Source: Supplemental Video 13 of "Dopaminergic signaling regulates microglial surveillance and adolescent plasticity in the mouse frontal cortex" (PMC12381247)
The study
The authors image microglia, the brain's immune cells, and dopamine axons through a cranial window in awake, head-fixed mice. They stimulate the axons with light and test how age and drugs affect microglia and axons.

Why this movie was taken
It is the adult, stimulation-without-drug condition, to compare with unstimulated adults and with adults given a D2 receptor blocker. Mice are Cx3cr1-GFP crossed to Th-Cre, so microglia carry GFP (shown in white; the axon channel does not appear to be shown). A virus injected into the ventral tegmental area puts the light-gated channel ChR2-tdTomato in dopamine neurons. Blue light (473 nm) over area M2 is given as one brief pulse train per minute for 10 min, with two-photon imaging between trains. Single panel; each frame is a 10 µm maximum projection, 1 min apart, labelled 0 min to 10 min Stim. Scale bar 20 µm.

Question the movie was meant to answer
Do the processes of adult microglia change during stimulation of dopamine axons, and if so, how and when?

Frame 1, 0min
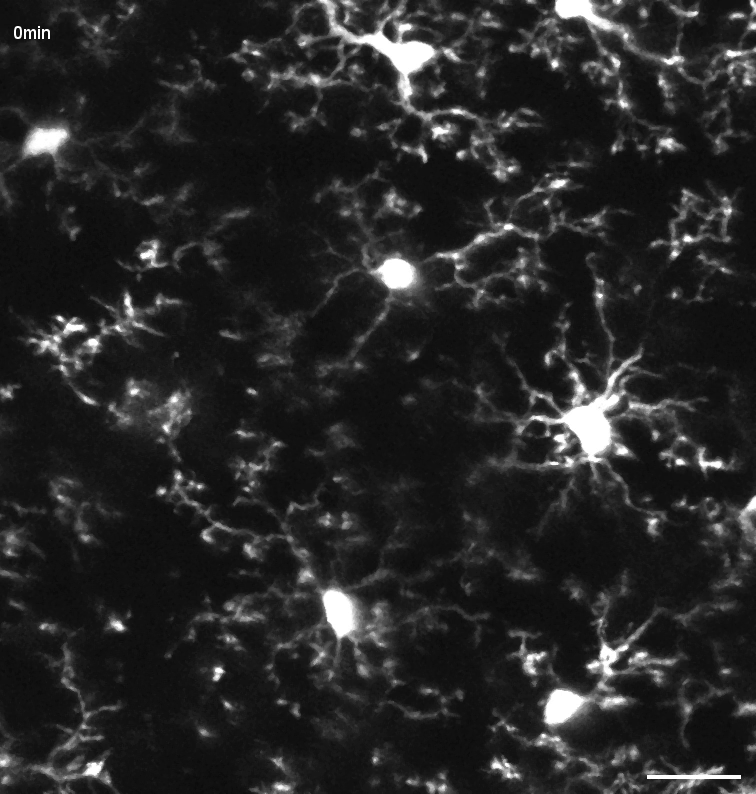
Adult cortical microglia divide the tissue into neighbouring territories, and each cell surveys its own from a largely stationary soma. Here GFP-filled somata about 10 µm across, several of them roughly 50 µm apart, send out branched processes ending in fine tufts and small bulbous tips, the ramified form of surveying microglia. Arbor fragments without a soma probably belong to cells above or below this 10 µm slab. The dark spaces are not empty: they hold unlabelled neurons, other glia, vessels and the dopamine axons, which are not shown.

In other work, actin-driven processes extend and retract over minutes, sampling synapses and axons and steering toward cues such as ATP through P2Y12 receptors. Norepinephrine can restrain this surveillance in awake mice, so neuromodulators can set its pace. The experiment asks whether dopamine axons do something similar. Blue light opens ChR2 in axons arriving from the ventral tegmental area, which should make them fire and release dopamine; microglia could respond directly, through dopamine receptors, or indirectly, through neurons, astrocytes or purines.

At 0 min the cells look unreactive: no soma is swollen and amoeboid, and no processes converge on one focus as they would around an injury. One frame cannot show motility, so this arrangement is the reference for later growth or retraction.

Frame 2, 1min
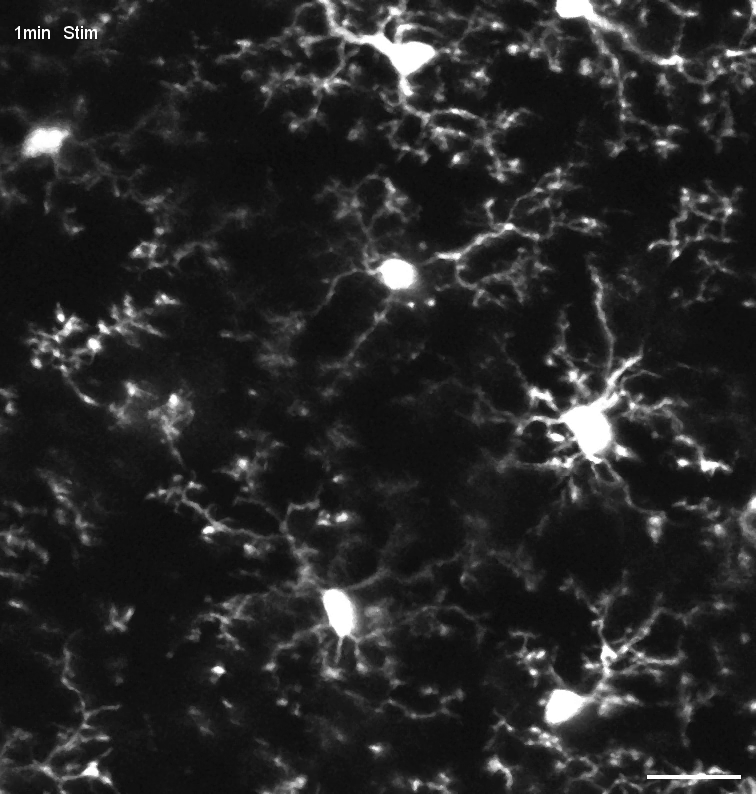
Adult microglia are remodelling their fine process tips within a minute, while the somata and primary branches stay anchored. This is the first frame marked Stim. On the large radiating cell, the long process loses the hook at its tip while its shaft becomes thicker, and a neighbouring process brightens and swells near the soma as its outer part fades. The round cell beside it loses a bulbous tip and a thin terminal filament, but keeps the branch that carried them.

Gains balance losses: across the field about 30% of the process area is newly occupied and 29% vacated. That fits local actin assembly and disassembly, with cytoplasm probably shifting along the shafts. A small focus shift could add to the change in the faintest tips. The arbors show no common direction or overall expansion, so this is still indistinguishable from ordinary surveillance. Dopamine could recruit processes, make them withdraw, or simply slow or speed their exchange; a slowing would leave arbor size unchanged and show only as fewer gains and losses per minute, so lack of growth would not mean lack of response.

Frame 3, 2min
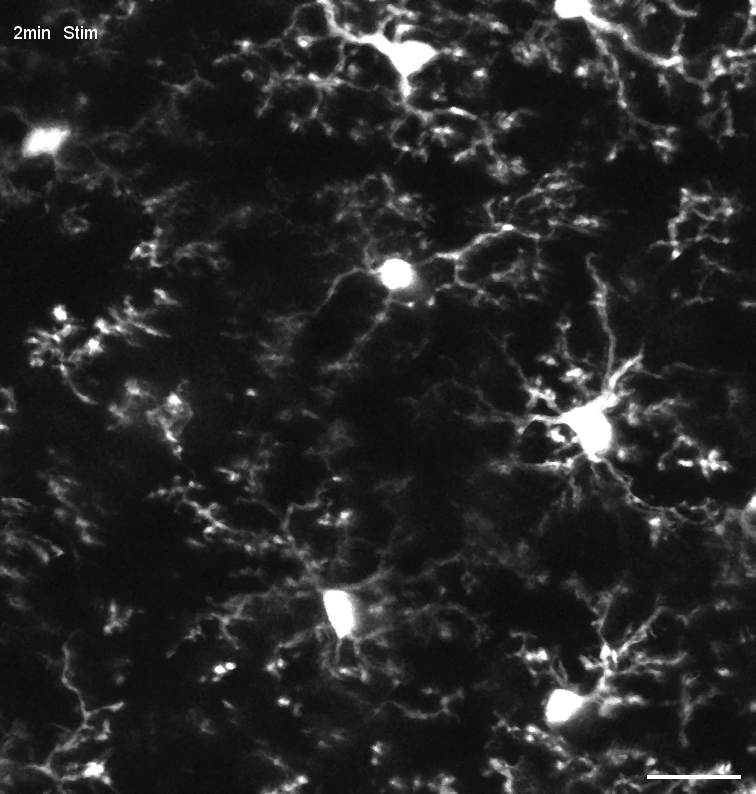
Adult microglia keep exchanging fine processes one for another, with no net gain yet across the field. On the cell with the oval soma, one side branch pushes out a curved extension of a few micrometres, ending in a small bulb, and its longest branch changes from a smooth shaft to a knobbly one bearing short protrusions. Nearby, a filament from the neighbouring arbor thins and pulls back from this cell's outer tips, leaving its end beaded. Such withdrawal may help keep territories separate, though one instance cannot show that.

The radiating cell regains a hook at the tip of its long process, so the earlier loss was reversible or partly a focus effect. Its lower process now runs farther toward the neighbour at the field edge, by growth or by moving into the slab.

Actin polymerising in short side protrusions probably drives the gains. Somata and main branches stay fixed, and a dopamine-specific response remains unproven.

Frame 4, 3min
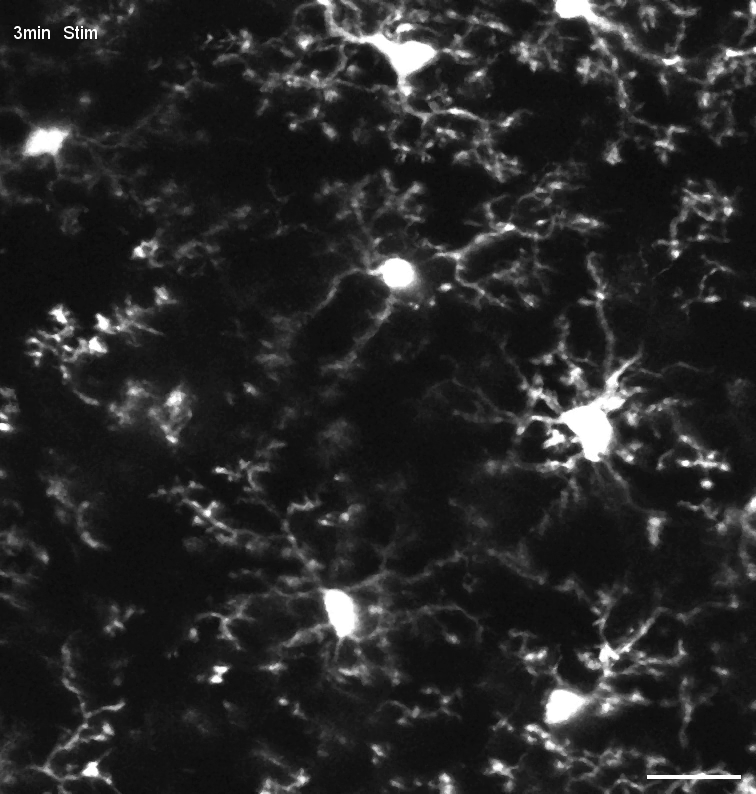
Adult microglia are still remodelling their fine branches on fixed somata, with gains and losses interleaved. On the radiating cell, the long process keeps its curved tip but puts out a side spur 4–5 µm long from a bright node partway along, the kind of local protrusion actin assembly would produce. Above its soma, small separate-looking bulbs now form a more continuous beaded branch, and a bright bulb appears beside its outer flank tuft. The round cell gains a faint, thin spur beside the node on its main branch.

The filament that ran from the meshwork arbor toward the oval cell, already beaded at 2 min, is now gone, completing its withdrawal. The radiating cell's lower process fades along most of its length, leaving a faint shaft and a separate bulb, while thin filaments on its opposite side and a long process from the oval cell toward its lower neighbour become clearer. Loss and gain of whole shafts together suggests a slight depth shift, so the lower process's apparent growth at 2 min was probably partly that too.

Three minutes into stimulation, the arbors show no shared expansion or convergence. That argues against recruitment of processes so far, but says nothing about whether dopamine has altered the pace of exchange.

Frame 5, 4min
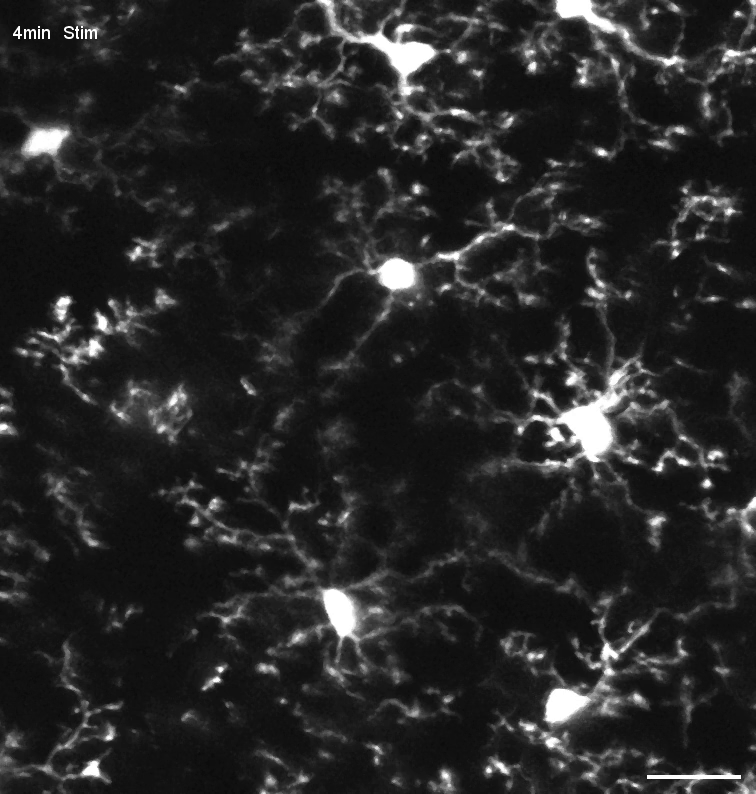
The radiating microglial cell is exchanging protrusions along its long process, while its soma stays put. The spur seen at 3 min fades to a faint stub, and a side branch about 5 µm long, ending in a bulb, now stands on the opposite side near the same node. A separate bulb lay close to that spot at 0 min, so the cell may be refilling an older twig as well as extending a new one. A bright lobe appears beside the node and the curved tip thickens as the shaft below thins, so cytoplasm is probably moving outward. Beside the soma, the stout upper process splits into several fine fingers, as actin-driven filopodia would.

Losses continue on the same cell: a thin filament fades on one flank and another breaks up on the opposite side. The round cell's main branch now joins its soma clearly, and the oval cell's long process looks more continuous. Whole shafts sharpening on different cells suggests slightly better focus or less motion, not new growth.

One spur fading as another branch appears across the shaft is turnover at a favoured site, not net growth, and neither event can be attributed to dopamine.

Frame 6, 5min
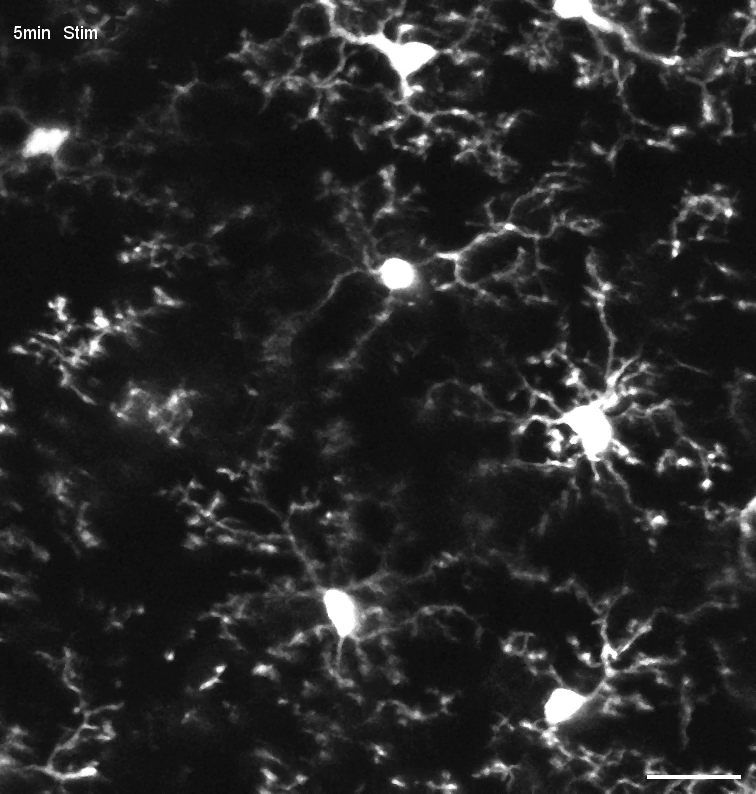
Adult microglia are still trading fine branches rather than enlarging their arbors. On the radiating cell's long process, the bulb-tipped branch dims to a faint thread, while a tapered protrusion about 4 µm long points out from the opposite side of the shaft, where the bright lobe lay at 4 min. The node thus alternates between its two sides. The curved tip straightens and dims as the shaft below thickens again, so cytoplasm may have drained back from the end, though a slight depth shift could contribute.

Beside that soma, separate bulbs join into a continuous branch as its outermost beads fade. The round cell gains definition: a diffuse patch on its lower branch resolves into an upturned prong a few micrometres long, and a stubby side twig looks thinner and longer. Actin-driven protrusion probably contributes, but its other twigs sharpen too, so focus may explain part of this. The oval cell's long process becomes patchier.

Halfway through stimulation, somata remain fixed and no shared expansion is clear.

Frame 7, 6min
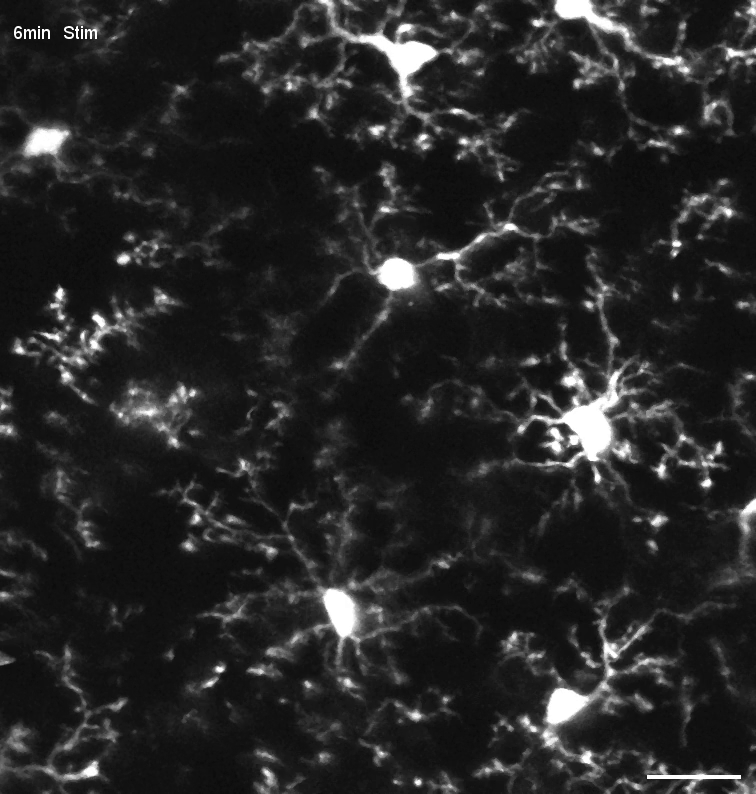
The radiating microglial cell keeps exchanging twigs within its arbor: some refill and link up while neighbours shrink. Above its soma, the beaded branch loses most of its sideways arm, leaving a separate bulb, while an upright process about 6–8 µm long becomes distinct. It was visible through the first four minutes and faint only at 5 min, so the cell is probably refilling or returning an existing process to the slab, not growing a new one. On its opposite flank, isolated terminal bulbs become a connected tuft with a short cross-branch and an upright prong, more convincing because several twigs change shape together.

Its long process has a thinner tip and dimmer nodes, but a bright bulb about 2 µm across now sits beside the shaft, just below the tapered protrusion seen at 5 min. It is probably the swollen end of a side twig whose link is too thin to see. The round cell's upturned prong blurs back into a diffuse patch, so that gain did not last. The oval cell shows a clearer ascending process.

These gains are local; somata stay fixed, and the cells share no net expansion or retraction.

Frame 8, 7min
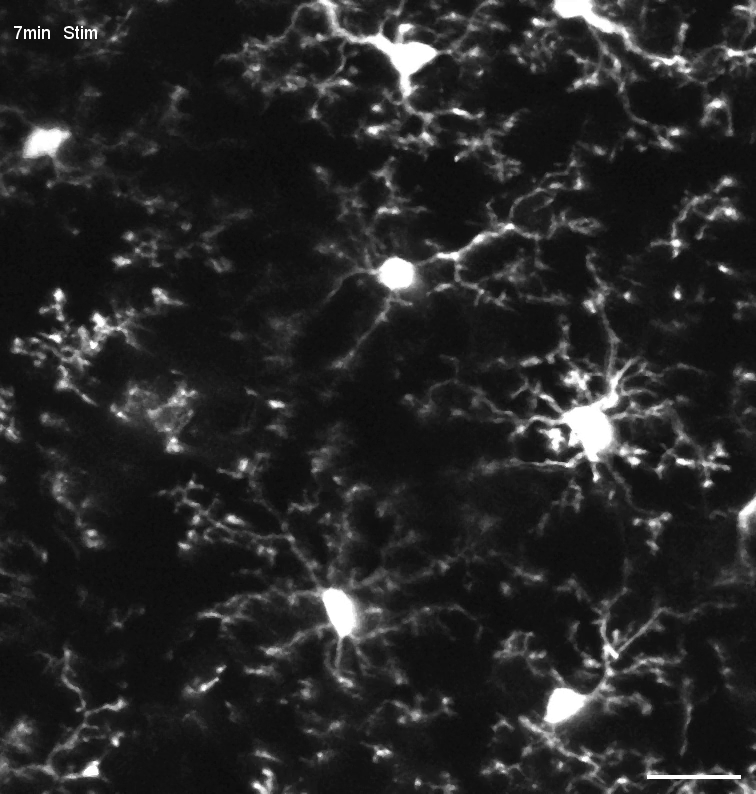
The radiating microglial cell is adding or refilling fine twigs on several sides of its fixed soma, the broadest elaboration so far, although the process area in its territory rises by only about 5%. Above the soma, the upright process persists and a beaded sideways arm reappears at its base. The nearby bulb broadens into a lobed cluster, and one finger on the stout upper process now joins a previously separate fragment. Below, scattered bulbs become a branched tuft. On the long process, the bulb beside the shaft enlarges, and a bulb shines again where the branch on the opposite side had ended at 4 min, so the cell reuses the same sites.

Local actin assembly probably drives the new lobes and tips, while cytoplasm refilling thin links could explain the joined pieces. The change is not all gain: a filament that closed a loop beside the soma disappears, and the opposite tuft loses definition.

A neighbouring arbor fragment lengthens a side twig from about 2 to 4 µm, but the round cell's main branches barely change and the oval cell's look patchier. Gains are strongest on one cell and match losses across the field, so they do not amount to a shared expansion.

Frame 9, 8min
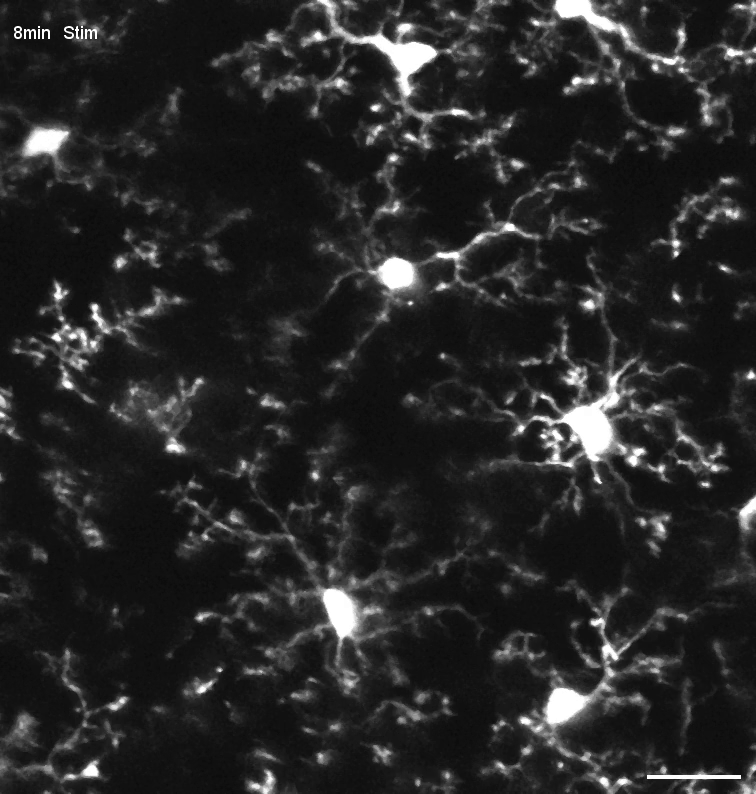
Several adult microglia are reshaping fine endings at once, but their arbors still do not clearly expand. In the arbor fragment to the left of the round and oval cells, a bulb becomes a distinct upright finger; next to it, the meshwork patch gains a forked tip a few micrometres long. Local actin-driven protrusion could produce both, since they change shape as well as brightness.

On the radiating cell, tufts beside the soma and at the outer flank now look like small open loops, and a twig on its lower neighbour curls into a similar hook. Such loops may be processes bending around unlabelled cellular elements, but the targets are not visible.

Losses continue: the oval cell's sideways process becomes dimmer and broken, even as its ascending branches become more continuous. That opposing change suggests a slight tilt or depth shift alongside real remodelling. Changes now reach several cells, but mixed gains and losses still do not establish a dopamine-driven response.

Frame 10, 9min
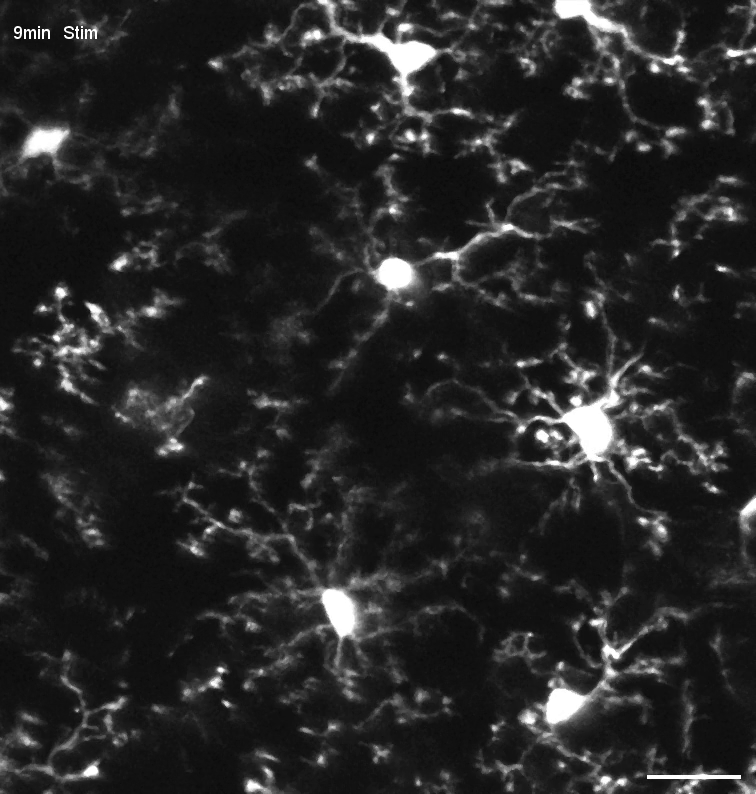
Adult microglia continue to swap fine endings for one another, but some recent protrusions hold. On the radiating cell, the upright process above the soma breaks down to isolated bulbs, a thin filament on the opposite upper flank is lost, and the looped tuft beside the soma condenses into a few bright bulbs. Local actin disassembly, with cytoplasm collecting in the remnants, could explain this. Meanwhile a stout finger looks longer and straighter, the descending process connects clearly to its terminal tuft, and the bulb beside the long process, present since 6 min, is now an elongated club.

The meshwork's fork resolves into one continuous prong about 8 µm long, so that protrusion has been consolidated, not withdrawn. In the nearby fragment, one upright tip rounds up into a bulb while the finger next to it thickens and leans. On the round cell, a thin spur about 5 µm long beside a branch node becomes clear again; it was visible at 3 to 5 min and faint since, so the cell is probably re-extending or refilling an old twig.

After nine minutes, somata are fixed and no shared expansion or retraction is clear. Most twigs still turn over, and a few outlast the minute-by-minute exchange.

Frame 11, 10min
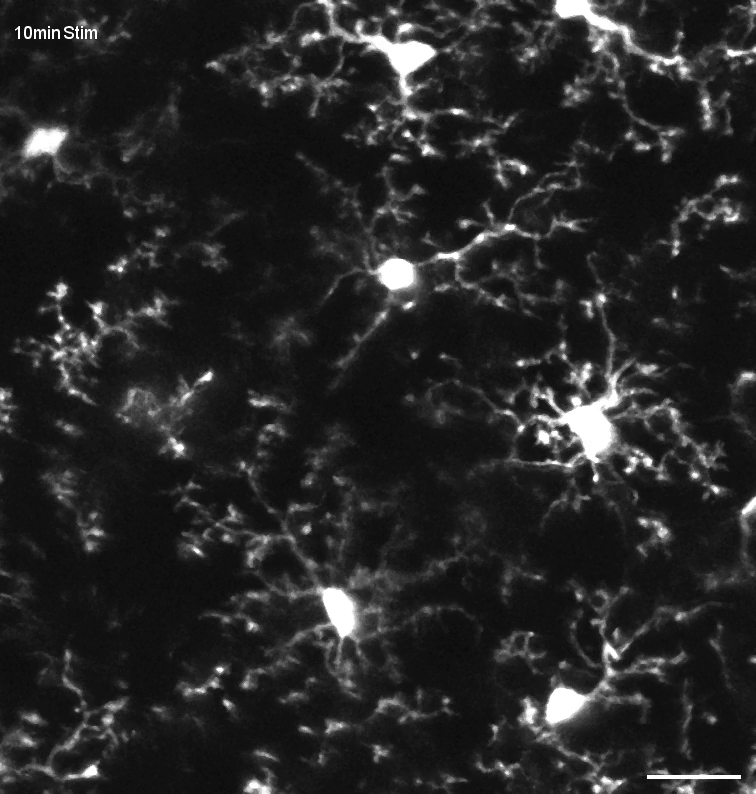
Adult microglia end the stimulation period still remodelling fine twigs around fixed somata. The round cell shows the clearest gain: the spur beside its branch node persists and swells into a bright terminal bulb, and a twig several micrometres long now trails from its lower branch where no continuous one was evident a minute ago. Its short descending twig from the main branch has been there throughout. Actin-driven protrusion and cytoplasm flowing into the tip probably both contribute. On the radiating cell, the long process connects to its hooked tip through a bright node, the club beside it becomes forked, and several fingers beside the stout process stand out again. The meshwork's prong keeps its length.

The radiating cell's descending process fades, leaving its terminal tuft apparently detached, and the oval cell's sideways branch breaks up. Whole branches fading together may reflect depth, so the losses I attributed to disassembly at 9 min may have been partly optical.

Over ten minutes, the process area in the field changes by only 2–3%: about 26% is gained and 26% lost each minute. The unstimulated adult movie of this study gains and loses about 36%. Stimulated arbors thus keep their size but may exchange processes more slowly, though one mouse per condition and differing depth stability cannot prove it.

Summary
Cortical microglia survey their territories by extending and retracting fine processes from a nearly fixed branch skeleton, probably through local actin assembly and disassembly. At 0 min they are ramified, with small somata and tufted arbors. From 1 to 3 min tips change within a minute, while somata and main branches hold; a filament from the meshwork arbor withdraws by 3 min. From 3 to 5 min the radiating cell's long process exchanges side twigs across one node: a spur fades, a bulb-tipped branch appears on the other side at 4 min and dims at 5 min. At 6–7 min that cell adds or refills twigs on several sides, but its process area rises only about 5%. At 8 min several cells reshape endings into fingers and hooks. At 9 min many of these gains reverse, yet a club beside the long process (from 6 min) and the meshwork's prong (from 8 min) last to the end. At 10 min the round cell's spur, seen earlier at 3–5 min, gains a bulb. Depth shifts probably explain some whole-branch fading. No soma becomes amoeboid and no processes converge on a focus.

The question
This movie answers the question partly. Adult microglial processes change throughout stimulation: in every minute about 24–30% of the process area is newly occupied and a similar share vacated. Gains and losses balance, and total process area stays within about 2–3%, so there is no sustained growth, net retraction or shared direction. The pace is the better clue. By the same measure, gains and losses average about 26% each per minute here, 36% in the study's unstimulated adult movie and 30% in the D2-blocker movie. This favours slower surveillance during stimulation over recruitment of processes, with the blocker in between. It is one movie per condition, and the unstimulated one is less steady in depth, although even its steadiest interval (about 30%) exceeds this movie's average. No onset can be placed: only one frame precedes stimulation, and the pace shows no clear step later. The axons and their contacts are not shown.

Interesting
1. A cluster of bulbs and small loops persists beside the radiating cell's soma, condensing by 9–10 min. It could be a phagocytic cup or processes wrapping a neuronal element. Confidence: high that it is there, low on its meaning. Test: label synapses, axons and lysosomes, and image finer z-steps.

2. A diffuse meshwork patch roughly 15 µm across keeps its place throughout and sends out a prong at 8–10 min. It could be thin microglial membrane around a cell body or vessel. Confidence: moderate on persistence, low on the target. Test: label vessels and neuronal somata, then reconstruct it by electron microscopy.

3. Protrusions differ in lifetime: about half of the area gained in one minute is vacated in the next, whereas the club beside the radiating cell's long process grows from 6 to 9 min and remains at 10 min. Contact with a synapse or axon may stabilise some tips. Confidence: high on persistence, low on the cause. Test: label dopamine axons and synapses, and compare lifetimes of touching and free tips before and during stimulation.

